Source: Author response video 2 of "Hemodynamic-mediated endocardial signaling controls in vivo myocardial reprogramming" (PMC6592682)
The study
The authors kill ventricular heart muscle cells in zebrafish larvae with a drug-activated transgene (nitroreductase plus metronidazole, usually at 5 days post-fertilization), and test how blood flow, the channel Trpv4, Klf2a and signalling pathways such as Notch relate to the response to injury. They also compare wild-type fish with several mutants.

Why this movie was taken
It was supplied in the reply to reviewers, captioned only "Wild type video", so it is probably the reference for a mutant or treated fish in a companion video; which one is not known. It appears to be a single greyscale transmitted-light view of a live zebrafish, with no fluorescent marker, labels, clock or scale bar. Age and any treatment are not stated. The paper's other bright-field heart movies were taken at 40 ms per frame, at 2 days post-fertilization; whether this applies here is unsure. The file has 439 frames, about 381 distinct.

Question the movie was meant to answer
How do the heart and blood move in a wild-type fish, as a basis for comparison?

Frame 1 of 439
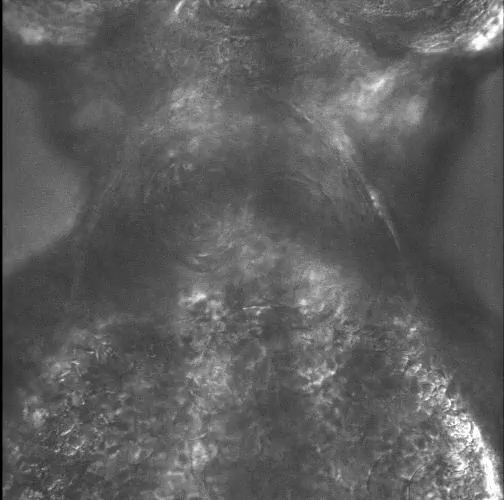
The system is a zebrafish heart working as a pump, apparently seen from the ventral side: parts of the eyes lie at the head end, the coarse, granular tissue toward the trunk is probably yolk with veins over it, and the heart should lie near the midline between them. It is unlabelled, so contrast comes only from how tissues scatter and refract light. The authors use the same recording in their Figure 5 as a wild-type control at 2 days post-fertilization, which sets the age.

In zebrafish at this stage, venous blood enters the sinus venosus, then the atrium, crosses the atrioventricular canal into the ventricle, and leaves through the outflow tract to the aortic arches. Pacemaker cells at the venous pole start each beat, and the impulse slows at the canal, so the atrium contracts before the ventricle. Valve leaflets have not yet formed, so some backflow through the canal is normal, and this reversing shear drives klf2a in valve precursors (PMC2773122); work on injured hearts links flow sensing to Trpv4 (PMC10817848).

At this instant the body outline looks intact, and fine curved lines near the midline, just ahead of the granular region, may be heart wall or pericardium. Chamber borders and individual blood cells are not distinct, so one still frame cannot show the phase of the beat, the flow direction or any injury.

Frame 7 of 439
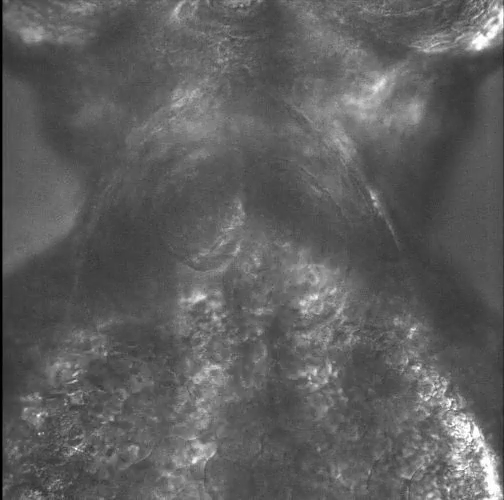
The ventricle is at its fullest and is starting to contract, while the atrium across the midline begins to refill. A rounded chamber beside the midline shows a smooth curved wall at its trunkward edge by about the fourth frame. That edge hardly moves yet, but the chamber's side walls already draw inward and it narrows by a little over a tenth. This fits early ventricular systole, just after atrial contraction has topped the chamber up: the muscle shortens from the sides first. The textured edge toward the midline may be the canal or the atrial border. Chamber identity rests on position and timing. At 40 ms per frame this stretch lasts about 200 ms, part of one beat.

Over the granular region, ring-like, cell-sized shapes move while the body outline stays still, so part of what I called yolk is blood in veins crossing it, probably the common cardinal veins. On both flanks the blood-cell texture shifts toward the midline, and close to the midline it also turns headward, toward the heart. Venous return is therefore forward and fast here, which fits an atrium that has just emptied and is expanding to take blood in.

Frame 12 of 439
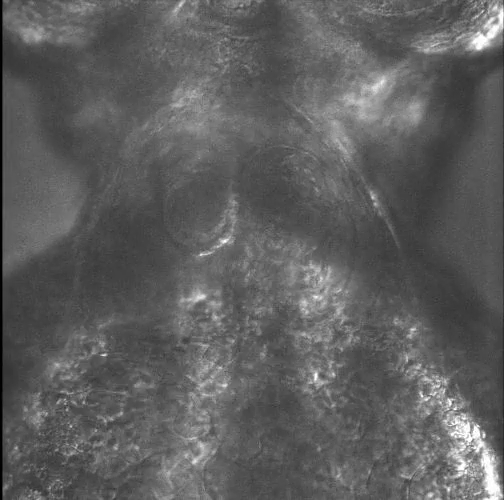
The ventricle is now shortening fastest while the atrium fills. The ventricle's trunkward wall draws headward, its outline becomes smaller and rounder, losing about a fifth of its width in these few frames, and the textured edge facing its neighbour tightens into a narrow crescent. Beside it, across the midline, the outline of the atrium emerges and broadens. This fits ventricular systole with atrial filling: muscle shortening would expel blood into the outflow tract while the relaxing atrium takes in venous blood. In ventral view the ventricle normally lies on the fish's right, which matches unless the image is mirrored.

Blood-cell shapes over the yolk still travel toward the midline from both sides and then headward, toward the expanding chamber, which supports calling it the atrium. The inflow was fastest earlier in the contraction and is already slowing by the end of this stretch, most strongly near the midline, as the atrium approaches its full size. Valves and ejection into the outflow tract are not resolved.

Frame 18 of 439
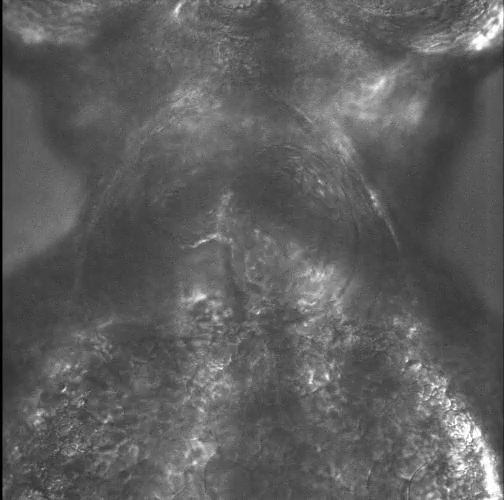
The ventricle reaches its smallest size and begins to relax, while the atrium tops out. The ventricle keeps its small, round outline, about a third narrower than when full, for most of the interval. Its textured edge then shifts slightly headward and sharpens into a forked junction at the midline. In the last two frames the outline fades as its lateral wall moves outward again, probably the start of muscle relaxation, although the wall leaving focus would look similar.

Across the midline, the atrium's thin outer wall can now be traced farther trunkward and barely expands further. Trunkward of the junction, a dark border and this wall bound a funnel-shaped space holding granular, cell-sized shapes that change every frame, probably the atrial inlet and sinus venosus. Cell-sized bright specks, probably blood cells, also appear in the headward part of the atrium. Its position favours the ventricle-atrium pairing over the reverse.

Venous inflow nearly stops beside the midline now and runs at about half its earlier pace over the outer yolk, without turning back. A full atrium that can stretch no further would hold the column of blood in this way.

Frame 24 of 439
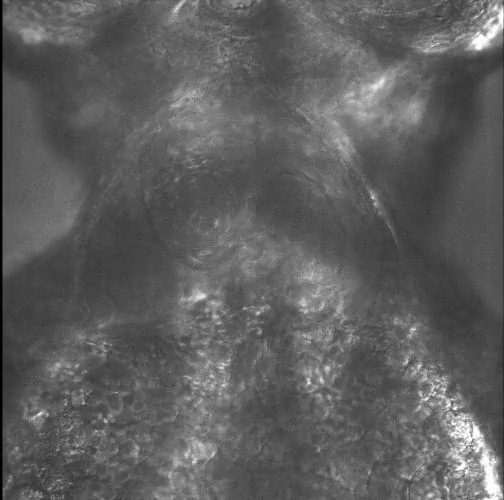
The heart has moved into the next beat's exchange: the ventricle relaxes and refills, and the atrium then contracts. The sharp forked junction at the midline blurs first, as the ventricle's lateral wall continues outward. Two or three frames later the atrium's outer wall draws headward and inward, and over the same few frames the ventricle regains a broad, round outline bulging trunkward. This order suggests that muscle relaxation begins the refilling and atrial contraction completes it. Cell-sized specks, probably blood cells, become visible in the headward part of the ventricle as those in the atrium fade, although none can be followed across the canal. The granular inlet funnel also loses its clear borders, perhaps because contracting muscle narrows it and limits backflow, or because it leaves focus.

Ring-like blood cells over the yolk look crisp because venous inflow stays slow while the atrium empties; it speeds up again only in the last frames, as the atrium reaches its smallest size. The ventricle's return to its starting shape gives a cycle of about 23 frames, or 20 distinct ones. At 40 ms each, that is about 74 beats per minute, slow for this stage, so anaesthesia, cool water or a different frame interval may contribute.

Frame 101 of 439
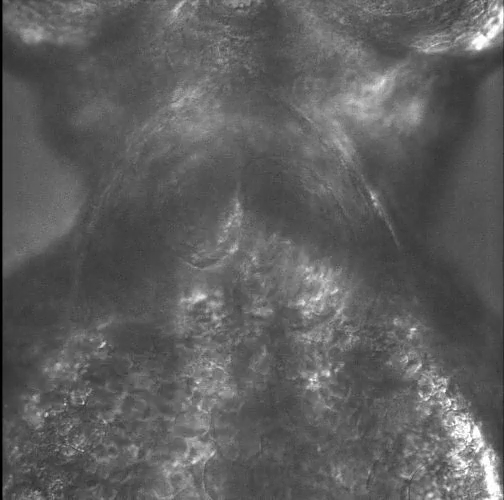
The heart keeps a repeatable beat, with no visible change in how the two chambers alternate. Over the latest cycle, the ventricle's trunkward wall draws headward and the midline edge tightens into the forked junction, while the atrium's wall and inlet stand out across the midline. The fork dissolves within about three frames, quicker than it formed, and the ventricle rounds out to its full size and has begun to tighten again by the end. The fast release probably reflects muscle relaxation with atrial contraction adding blood, though rotation through focus could exaggerate it.

The same shape returns after about 23 movie frames, or 20 distinct ones, about 74 beats per minute if 40 ms applies. A little over three such cycles have passed since the ventricle was last described as full, so it is now a few frames into the next contraction, as steady pacing predicts.

Body outline and pericardial edges hold, with no obvious swelling. In each beat blood over the yolk surges toward the midline and heart from both sides while the ventricle starts to contract, then nearly stops beside the midline as the atrium fills, so venous return is forward but pulsed.

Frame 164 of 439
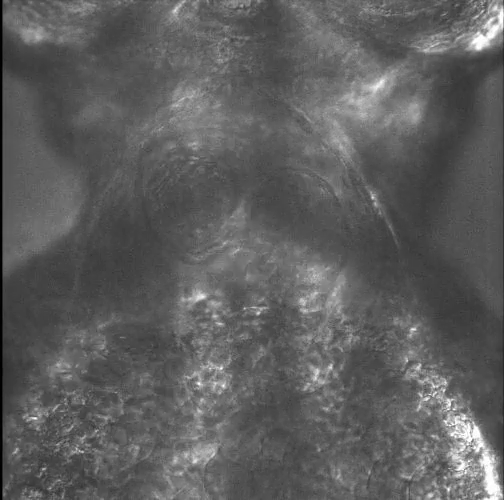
The heart keeps the same steady rhythm, with no visible change in chamber size, wall shape or body outline. The ventricle's look at the last note returns two cycles later, and the current pose matches the one 23 frames before, so pacemaker firing appears regular.

The atrium is now probably contracting. Its outer wall reached far trunkward just a few frames ago; now a clear arc marks a more headward, rounded margin, while the ventricle across the midline has broadened and shows fine concentric lines. These are perhaps layers of muscle wall; trabeculae are less likely, since they begin only at about 55-60 hours (PMC11234374). Cell-sized specks show in the headward part of the ventricle, as expected if blood has just entered. A short, sharp line near the venous inlet also appears at this phase in both beats, possibly an inlet wall pulled into focus by atrial shortening. The ventricle tightens over a little more than half the cycle but re-expands within about six frames, consistent with relaxation helped by atrial filling.

Blood over the yolk near the midline is almost still at this moment, as in earlier atrial contractions, after streaming toward the heart earlier in the beat.

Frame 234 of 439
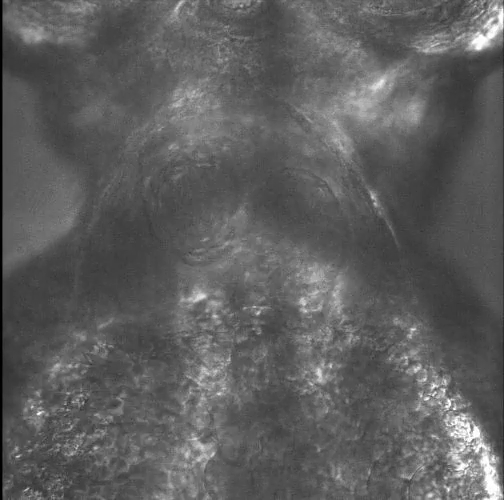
The heart is still pumping at the same steady pace: about three beats after the last note, both chambers return to nearly the same pose, which keeps the cycle near 23 movie frames. Pacemaker firing and conduction between the chambers therefore appear stable, with no sign of dropped beats or weakening contraction.

Within the latest beat, the ventricle finishes filling in the first few frames, and its midline and trunkward edge then gathers into a sharp border by about the ninth. Over the next eight or so its outline goes on shrinking to a small circle. The border then gives way to a broad, finely lined outline within about three frames. The long tightening probably reflects sustained muscle shortening during ejection, and the abrupt return reflects relaxation with atrial contraction. Late in the tightening, the atrium shows its fullest textured wall, consistent with venous filling.

The short line near the venous inlet also shows faintly during contraction, so it does not belong to atrial shortening alone. Blood over the yolk still runs toward the midline and heart in each of these beats, fast as the ventricle starts to contract and slow once the atrium is full, and the pericardial outline shows no swelling.

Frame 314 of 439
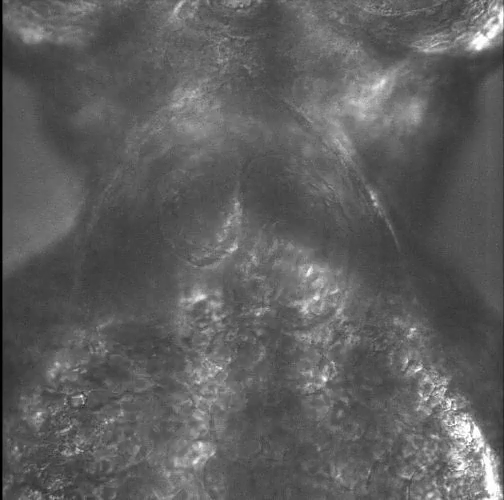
The heart keeps its steady rhythm about three beats later, with no visible change in chamber size, alternation or body outline. The current pose closely matches the one 23 frames earlier, so pacemaker firing still looks regular.

The ventricle is in the first part of its contraction: its trunkward wall was most extended a few frames ago and is now drawing headward. One beat earlier, the same pose led to a tightening midline edge and then the forked junction, about nine frames later. The wall returned trunkward within about five frames, as the atrium's margin formed a smaller arc, again consistent with muscle relaxation plus atrial filling. The ventricle shortens almost continuously, with little pause until it is smallest.

Blood over the yolk is in the fast part of its pulse now, moving toward the midline and then headward to the inlet while the atrium expands. It keeps moving, without visible pooling. Ejection and the closing of the canal remain unresolved.

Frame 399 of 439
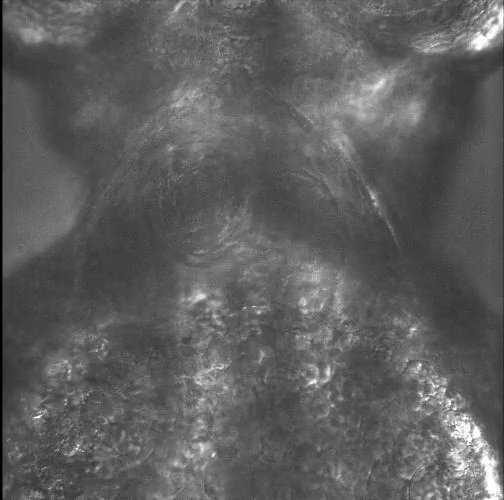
The heart is still beating with the same rhythm and chamber alternation: the pose of the last note recurs about three beats later, and the current pose closely matches that of 23 frames ago. No lasting change in chamber size, body outline or pericardium suggests that pacemaker firing and contraction stay stable.

In the latest beat, the ventricle's midline edge tightens and draws headward over roughly ten frames, ending in the small forked junction, while the atrium's textured wall becomes prominent. The ventricle then regains its broad, finely lined outline within about six frames as the atrium's margin forms a smaller arc. This again fits gradual ejection followed by quick relaxation and atrial filling.

Some bright patches in the granular region stay put through the beat, so they are probably yolk or overlying tissue. Shapes between and beside them are blood cells crossing the yolk: on both flanks they move toward the midline, never away from it overall, and near the midline they turn headward to the heart. Their pace is as strongly pulsed as in the first beats, so venous return has not weakened. Valve competence remains unresolved.

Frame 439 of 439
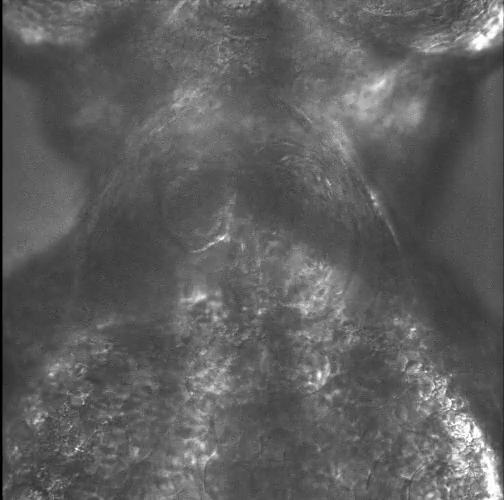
The heart ends the movie in late ventricular contraction, with the atrium nearly full. The pose matches that of 23 frames earlier, so pacing and conduction remain regular.

In this last cycle, the ventricle's forked midline junction stays sharp for about three frames, then dissolves over the next three to six as the muscle relaxes and the trunkward wall rounds out. The ventricle then tightens again over about 11 frames, its edge narrowing from a crescent to the fork. As the fork starts to dissolve, the granular inlet becomes brighter and streaked beside the atrium's outer wall. Venous inflow is almost halted at that point of the beat, so this probably marks blood held at the entrance of a full atrium, or the wall coming into focus. The short inlet line is sharpest during ventricular refilling, so it may be partly linked to atrial contraction.

As a wild-type reference, the movie supports steady, alternating chambers, forward venous return that pulses with the beat, and no obvious pericardial swelling. It cannot establish ejection, canal closure or flow from atrium to ventricle, nor show Trpv4, Klf2a or Notch activity.

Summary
The heart works as a two-chamber pump in which the probable atrium and ventricle take turns filling and shortening. The ventricle is fullest around frames 1–3, narrows by about a third by frames 12–16, and begins to widen again around frames 17–18. The atrium expands through the same contraction, is fullest near frames 15–18, and contracts at about frames 20–24, when the ventricle regains its full size.

This cycle repeats about 18 times, every 23.5 frames (20.4 distinct ones), with no dropped beat or fading wall excursion, which implies regular pacemaker firing and conduction. Frames 101 and 314, nine cycles apart, show nearly the same early-contraction pose, and frame 439 is again near the fork. At 40 ms per distinct frame the rate is about 74 beats per minute.

Venous blood moves forward. Cell-sized shapes over the yolk travel toward the midline from both sides and then headward to the atrial inlet, in every beat. The flow is fast as the ventricle starts to contract and the atrium expands, and near the midline it almost stops once the atrium is full. Some bright patches there are fixed tissue.

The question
The movie answers most of this. The authors use the same recording as a wild-type control at 2 days post-fertilization, described as having normal blood flow. Heart motion is clear: two chambers alternate at a steady rate and amplitude, with no obvious pericardial swelling between frames 1 and 439.

Blood motion is partly clear. Return to the heart is forward and pulsed on both flanks. Cell-sized specks appear in the atrium while it fills (frames 11–20) and in the ventricle while it refills (frames 22–26), but no cell can be followed across the canal or into the outflow tract. Ejected volume, closure of the canal and shear on the endocardium remain unmeasured. At this age backflow through the canal is normal, because valve leaflets have not formed (PMC2773122), so this view cannot tell normal from abnormal backflow. The authors' companion trpv4 mutant movie shows a nearly equal cycle (20.9 distinct frames) and also venous flow toward the midline, so neither feature separates these two fish.

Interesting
First, the ventricle tightens over roughly 15 frames but its edge returns in about 3–6. Its lateral wall moves outward two or three frames before the atrium visibly shrinks, so relaxation probably starts the refilling and atrial contraction completes it. I am confident of the asymmetry, but less so of its cause, because rotation through focus could contribute. High-speed volumetric imaging of labelled myocardium would give true chamber volumes.

Second, about 74 beats per minute is slow: controls at 48 hours beat near 1.7 Hz, about 100 per minute (PMC2773122). The mutant fish is equally slow, so shared conditions such as anaesthetic, cooling or the stated frame interval explain it better than genotype. This matters because slowing the heart reduces reversing flow in the canal (PMC2773122). Acquisition metadata and recordings at controlled temperature would settle it.

Third, venous inflow is gated by the atrium. Near the midline, blood surges right after atrial contraction and nearly halts when the atrium is full, while the outer yolk flow only halves, perhaps because the compliant veins store blood. Small backward shifts near the inlet cannot be separated from wall motion. Tracking fluorescent red cells at higher speed would show whether any blood flows back into the veins, and whether contracting inlet muscle limits it.

